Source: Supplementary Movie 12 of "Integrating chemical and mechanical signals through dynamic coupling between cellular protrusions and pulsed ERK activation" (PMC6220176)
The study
The authors use live imaging of cultured human and mouse cancer cell lines to study ERK signalling in single cells, together with cell shape changes, and how growth factor and the stiffness of the substrate affect them.

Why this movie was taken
It compares MCF7 human breast cancer cells grown on collagen-coated hydrogels of two stiffnesses. The layout is 2 by 2: top row soft (0.5 kPa), bottom row stiff (50 kPa), with two example fields per row. The single grey channel is ERKKTR, a fluorescent reporter that moves between nucleus and cytoplasm: it leaves the nucleus when ERK is active and returns when ERK activity falls, so a nucleus darker than the cytoplasm means higher ERK activity. There is no separate nuclear or membrane marker. Confocal time-lapse, one frame every 180 s, 21 frames; the printed clock runs 00:00 to 01:00 (hours:minutes). Scale bar 10 µm. The EGF dose in this movie is not stated.

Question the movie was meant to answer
On each substrate, how do the cell outline and the nuclear and cytoplasmic reporter signal change over the hour, and is there any relation between them?

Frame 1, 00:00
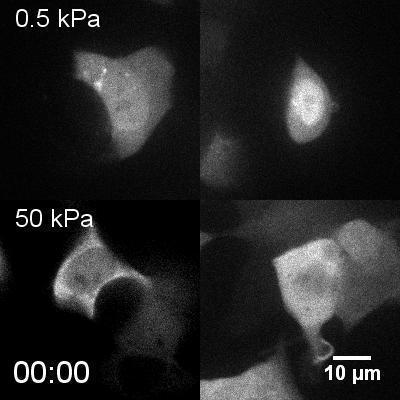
These MCF7 breast cancer cells grip collagen through integrins, and their actomyosin pulls on those adhesions. A stiff gel resists the pull, so in many adherent cells adhesions mature and spreading increases, while a soft gel yields. Integrin signalling and growth factor receptors both feed the Ras-Raf-MEK-ERK cascade. Active ERK phosphorylates ERKKTR, shifting the balance of its nuclear import and export toward the cytoplasm; when phosphatases win, the reporter returns to the nucleus within minutes. The movie asks whether this shuttling changes along with cell outline, and whether stiffness alters either.

At the start, the cells already differ in ERK state. On soft gel, the compact, teardrop-shaped cell holds about 1.5 times more reporter in its nucleus than in its cytoplasm, so its ERK activity is low. The broader soft-gel cell is also ERK-low, with a large oval nucleus roughly 1.3 times as bright as its cytoplasm, though the edge of that nucleus is faint. On stiff gel, both central cells have nuclei about 20% dimmer than the surrounding cytoplasm, indicating somewhat higher ERK activity; in one the dim zone is small, so the focal plane probably only grazes the nucleus. Their corners and tapered extensions suggest tension between anchor points, and the concave edge of one probably wraps an unlabelled neighbour. Overall brightness mostly reflects expression level, so only the ratio within each cell is informative, and four fields cannot establish a stiffness effect.

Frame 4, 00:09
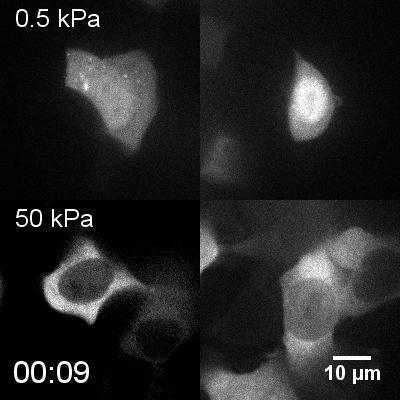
On stiff gel, ERK activity appears to rise over these nine minutes. The cell with the concave edge tells it best: its nucleus is nearly even with the cytoplasm at 00:03, falls to about two thirds of it by 00:06, and holds well under half by 00:09, while the nuclear outline stays about the same size. The other central cell dims its nucleus mainly in the last three minutes, and dimmer neighbours now show dark nuclei too. Such a shared, minutes-long shift fits a common stimulus, perhaps EGF, although its timing is not given and coincident spontaneous pulses would look the same. The nuclei of the second cell and of the neighbours also come into the focal plane, which probably exaggerates their change.

The second stiff-gel cell meanwhile replaces its thin tail with a broad lower end about 12 µm wide, while its upper edge shifts the same way. Part of that shift is shared by its neighbour, and the change of focal plane contributes, so spreading at the lower end is likely but not certain. On soft gel, the teardrop cell keeps ERKKTR nuclear and barely changes shape. The broad cell shifts sideways, drawing in one flank a little more than the other advances, and its nucleus stays brighter than its cytoplasm, so shape changes here without visible ERK activation.

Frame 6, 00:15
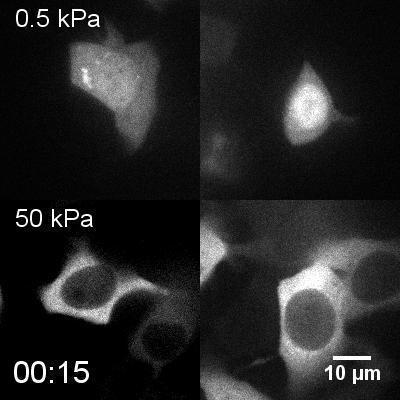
ERK activity is still climbing in the second stiff-gel cell, and this strengthens the earlier reading. Its nucleus loses ERKKTR in two similar steps, to about half the cytoplasmic level at 00:12 and about 40% at 00:15, when it stands as a dark disc inside a bright rim. The nucleus barely changes size over the last three minutes, so focus alone is a weaker explanation. The concave-edged cell has probably reached a plateau, since its nucleus stays near 30% of the cytoplasm while its arm lengthens by about 6 µm around the unlabelled neighbour. Actin-driven protrusion would account for this, and here it follows within minutes of the ERK rise.

The soft-gel cells also remodel, but with ERK still low. The broad cell draws in its lower flank and, by 00:12, puts out a thin spike from its upper notch, while its nucleus stands out brighter than the cytoplasm. The teardrop cell shortens at its tip and by 00:15 extends a fine side process, with its nucleus still reporter-rich. Protrusion therefore appears here before any visible ERK activation. In other work on cancer cells, Ras activated at protrusions drives ERK pulses (PMC11988430), so these processes could come first in such a sequence, but nothing in this interval yet shows that.

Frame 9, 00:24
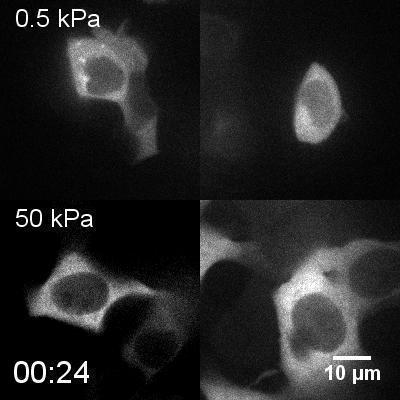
ERK now switches on in the soft-gel cells, about 10 to 12 minutes after the sharpest change on stiff gel. In the teardrop cell, nuclear ERKKTR starts falling by 00:18, is nearly even with the cytoplasm at 00:21, and is below it by 00:24. The broad cell passes from a nucleus still at or above its cytoplasm to clear exclusion between 00:18 and 00:21. This reversal within each cell argues for real export rather than dimming. A later stimulus, or slower receptor-to-ERK signalling on soft gel, could explain the lag; the movie cannot separate them.

Shape changes lead and overlap this rise. The teardrop cell's side process, already out before export began, is thickest at 00:21 and largely withdrawn by 00:24 as the nucleus clears, and its tip blunts. The broad cell's upper spike, also out beforehand, becomes a tuft. In both fields protrusion thus comes first, as expected if it feeds ERK, although two cases could be chance and the reporter itself lags ERK. A second dim oval in the lower part suggests that the "broad cell" is probably two touching cells, and the second nucleus empties too, by 00:24.

On stiff gel, ERK stays high, and the concave-edged cell pushes its outer corner out by 2 to 3 µm. In its partner, a reporter-poor shadow appears against the lower side of the nucleus.

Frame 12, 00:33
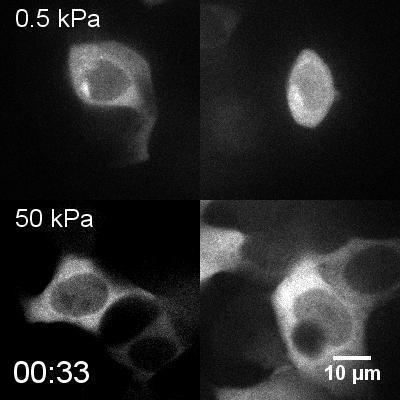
ERK activity is now easing off on stiff gel. In both central cells ERKKTR steadily re-enters a nucleus that stays sharply outlined, making it brighter relative to the cytoplasm by 00:33, though still only about half as bright. In other cells, inhibitory feedback onto SOS and Raf, receptor internalisation and phosphatases end such pulses, and probably do here. The concave-edged cell's arm thins and draws back by about 4 µm between 00:27 and 00:33, so protrusion and ERK wane together in this cell. On soft gel, the teardrop cell is most ERK-active at about 00:27 and then starts to regain nuclear reporter, while the touching pair also passes its peak but keeps its nuclei clearly darker. The teardrop cell's upward shift may be partly drift.

In the second stiff-gel cell, the reporter-poor shadow sharpens into a round body about 8–9 µm wide, darker than the nucleus it overlaps. It could be a vacuole, or an unlabelled cell invading or overlying it.

The soft-gel pair withdraws its spikes by 00:27 and rounds its upper edge just as ERK peaks, so high ERK does not guarantee protrusion; the spikes belong to the rise of this pulse, not to its height.

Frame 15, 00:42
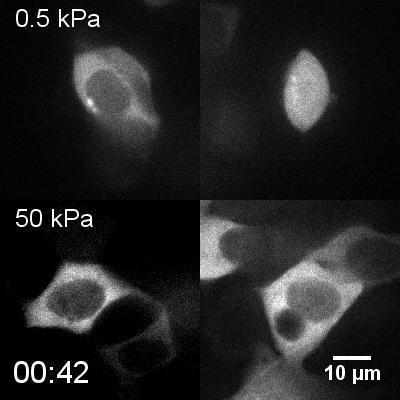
ERK activity now diverges between cells rather than easing everywhere. In the concave-edged stiff-gel cell, ERKKTR is again more clearly excluded from the nucleus than at 00:33, so the decline I described there did not continue and may have been a brief dip. Its stiff-gel partner keeps a dimmer nucleus with little further change. On soft gel, the broad cell stays ERK-active, whereas the teardrop cell's reporter becomes almost even by 00:36 to 00:42, consistent with its short pulse ending as phosphatases win.

The second stiff-gel cell reshapes strongly while its ERK stays up: its right flank pulls in and straightens between sharp corners, as expected of actomyosin tension between anchors. The round body now lies largely within cytoplasm beside the nucleus, favouring a vacuole or an engulfed cell; MCF7 cells are known for entosis. The broad soft-gel cell loses its trailing arm, probably by retraction, although the blur suggests the arm also left focus. Shape and ERK remain loosely coupled.

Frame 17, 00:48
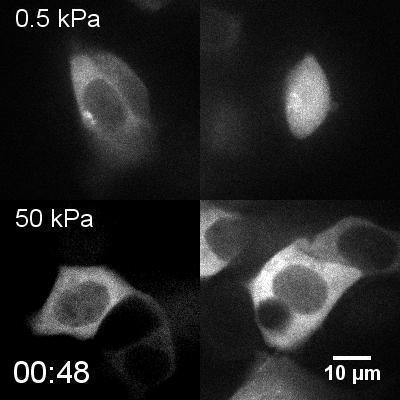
ERK activity fluctuates in the concave-edged stiff-gel cell rather than holding a plateau. Its nucleus, near 40% of the cytoplasm at 00:42, partly fills back with ERKKTR to a little over half by 00:48, so the easing seen at 00:33 and the recovery after it probably belong to repeated partial pulses. In other epithelial cells, feedback onto the Ras-Raf pathway produces such pulses.

Its stiff-gel partner keeps clear nuclear exclusion, perhaps slightly stronger, while reshaping. Its lower end shortens and rounds away from the neighbour below, mostly after 00:45, while its upper flank bows outward and its opposite flank becomes concave. Loss of an anchor there, with actomyosin contraction, would account for this. The cell's overall displacement is shared by neighbours, so it is mostly drift.

On soft gel, the pair loses its lateral corner and the upper nucleus elongates with the narrowing body, yet ERK stays high. The teardrop cell goes past even: its nucleus becomes about 1.2 times as bright as its cytoplasm, so its ERK pulse has ended and phosphatases are returning reporter to the nucleus, while its outline only tilts slightly. Here ERK falls with almost no change of shape, whereas the pair changes shape with little change in ERK.

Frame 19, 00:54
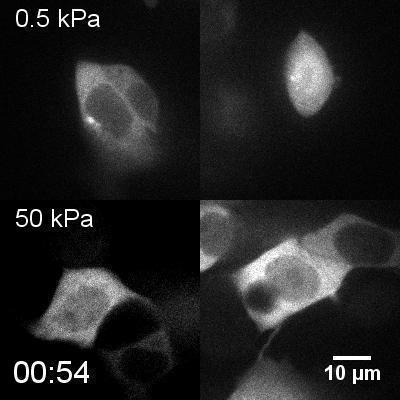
ERK activity is now easing in both central stiff-gel cells. In the concave-edged cell, ERKKTR keeps refilling the nucleus until it is only slightly dimmer than the cytoplasm, so the fall seen at 00:48 continues. Its partner, which had held exclusion, also regains nuclear reporter over both three-minute steps, although its blurring nuclear edge means focus may exaggerate this. The dim neighbour beside it keeps a dark nucleus, so the decline is not universal.

The partner is pulling itself into a taut block: its lower end retracts, leaving a thin strand toward the cell below that lengthens by 00:54, probably a retraction fibre. The release I inferred at 00:48 was therefore incomplete. Its opposite flank briefly puts out several spikes and then keeps one at a sharp corner between straightened edges, consistent with actomyosin tension. Here contraction coincides with falling ERK, but one cell cannot show cause.

On soft gel, the pair stays ERK-active, and a clearer boundary between its two dark nuclei supports two touching cells. The teardrop cell's nucleus, with a nucleolus visible again, is now about 1.3 times as bright as its cytoplasm, so its return to low ERK continues; its upward shift is shared by its neighbours and is largely drift.

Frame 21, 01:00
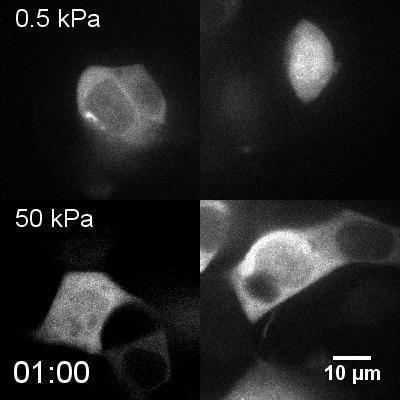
ERK activity keeps falling in the central stiff-gel cells. The concave-edged cell refills its nucleus until ERKKTR is almost even with the cytoplasm by 01:00, while its outline stays sharp, so real import is likely; its outer corner also pulls in. Its partner's nucleus also brightens, mostly by 00:57, although its blurred edge means rounding or focus contributes. Dim stiff-gel neighbours still exclude the reporter, so inactivation remains unsynchronised.

The partner loses its upper corner and domes over its nucleus by 00:57, while its lower spike disappears and that edge pulls straight. Anchor release with cortical contraction would explain this. The strand no longer reaches the cell below and shortens, probably a detached retraction fibre, although it may have left focus.

On soft gel, the touching pair rounds and draws in its lower side while contrast weakens in both nuclei by 01:00, hinting that ERK is easing. The teardrop cell's nucleus reaches about 1.4 times its cytoplasm, close to its starting ratio, so this cell has completed one full ERK pulse and recovery. Contraction and falling ERK overlap in three of these cells, but the teardrop cell switched off without contracting, and these few cells cannot establish a stiffness effect.

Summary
These MCF7 cells balance actomyosin pull against collagen adhesions, while the Ras-Raf-MEK-ERK cascade sets where ERKKTR sits. Active ERK favours its export from the nucleus; phosphatases reverse this. At 00:00 the stiff-gel cells already had slightly dim nuclei, and by 00:09 to 00:15 these were sharply cleared, with dim neighbours also showing dark nuclei. On soft gel, nuclei stayed brighter than cytoplasm until about 00:18, then lost reporter by 00:21 to 00:24. The teardrop cell made one complete pulse: its nucleus-to-cytoplasm ratio fell from about 1.5 to 0.7 at 00:27, was even by about 00:40 and was back near 1.4 at 01:00. The touching pair stayed ERK-active until contrast weakened at 01:00. The concave-edged stiff-gel cell was most excluded at 00:18 to 00:21, eased at 00:33, recovered by 00:42, then declined to near even at 01:00; its partner also eased around 00:33, recovered partly by 00:45, and declined from about 00:51. Meanwhile the soft-gel pair sent out and withdrew spikes, lost its arm and became compact, the teardrop cell became lens-shaped with two pointed ends, the concave-edged cell extended and drew back an arm, and the second stiff-gel cell broadened its lower end, then retracted, straightened and domed over its nucleus. Feedback and adhesion turnover probably drive these changes, but neither was imaged.

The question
Partly answered. Cells on both gels raised ERK and changed outline; the sharpest rise came earlier on stiff gel (00:06 to 00:15) than on soft (00:18 to 00:24). The clearest relation is in order: both soft-gel fields put out processes while ERK was low (00:12 to 00:15), ERK rose 3 to 9 minutes later, and the processes were gone by 00:24 to 00:27, when ERK peaked. On stiff gel the arm of the concave-edged cell lengthened during and just after its rise (00:09 to 00:15) and drew back from 00:27 as ERK first eased. This fits other work in cancer cells, where Ras activated at protrusions drives ERK pulses (PMC11988430), but this movie shows order only, and the reporter lags ERK. The falling phase is looser: the pair lost its arm with ERK high, the second stiff-gel cell contracted first with ERK high (00:42 to 00:48), then with ERK falling (00:54 to 01:00), and the teardrop cell switched off with almost no shape change. Few cells, unstated stimulus timing, focus changes and drift prevent a stiffness conclusion or causal claim.

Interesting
The second stiff-gel cell contains a round, reporter-poor body about 8 µm wide, first a shadow at 00:21, distinct by 00:33 and beside the nucleus from 00:42. It could be a vacuole or an engulfed cell; MCF7 cells undergo entosis (PMC5624876), but there the newly engulfed cell keeps the size of a cell in suspension and the host nucleus becomes crescent-shaped, so this small body beside an oval nucleus slightly favours a vacuole or a late remnant. I am confident it is real, but unsure of its identity. Membrane and DNA dyes with z-stacks would distinguish these, and ROCK inhibition would test for entosis.

The teardrop cell's ERK pulse was short and returned almost to baseline, while the pair on the same stiffness stayed active for the rest of the hour. Contact between the paired cells, or their continuing remodelling, might prolong ERK activity. I am fairly sure of the difference, not its cause. Comparing many single and touching cells on soft gel, with a nuclear marker, would test this.

The central stiff-gel cells lost nuclear exclusion while dim neighbours kept it (00:54 to 01:00). ERK shut-off may therefore be cell-autonomous, set by each cell's feedback or receptor level. I am fairly sure of the asynchrony, not its cause. Longer tracking of many cells, with optogenetic Raf activation to bypass receptors, would test this.

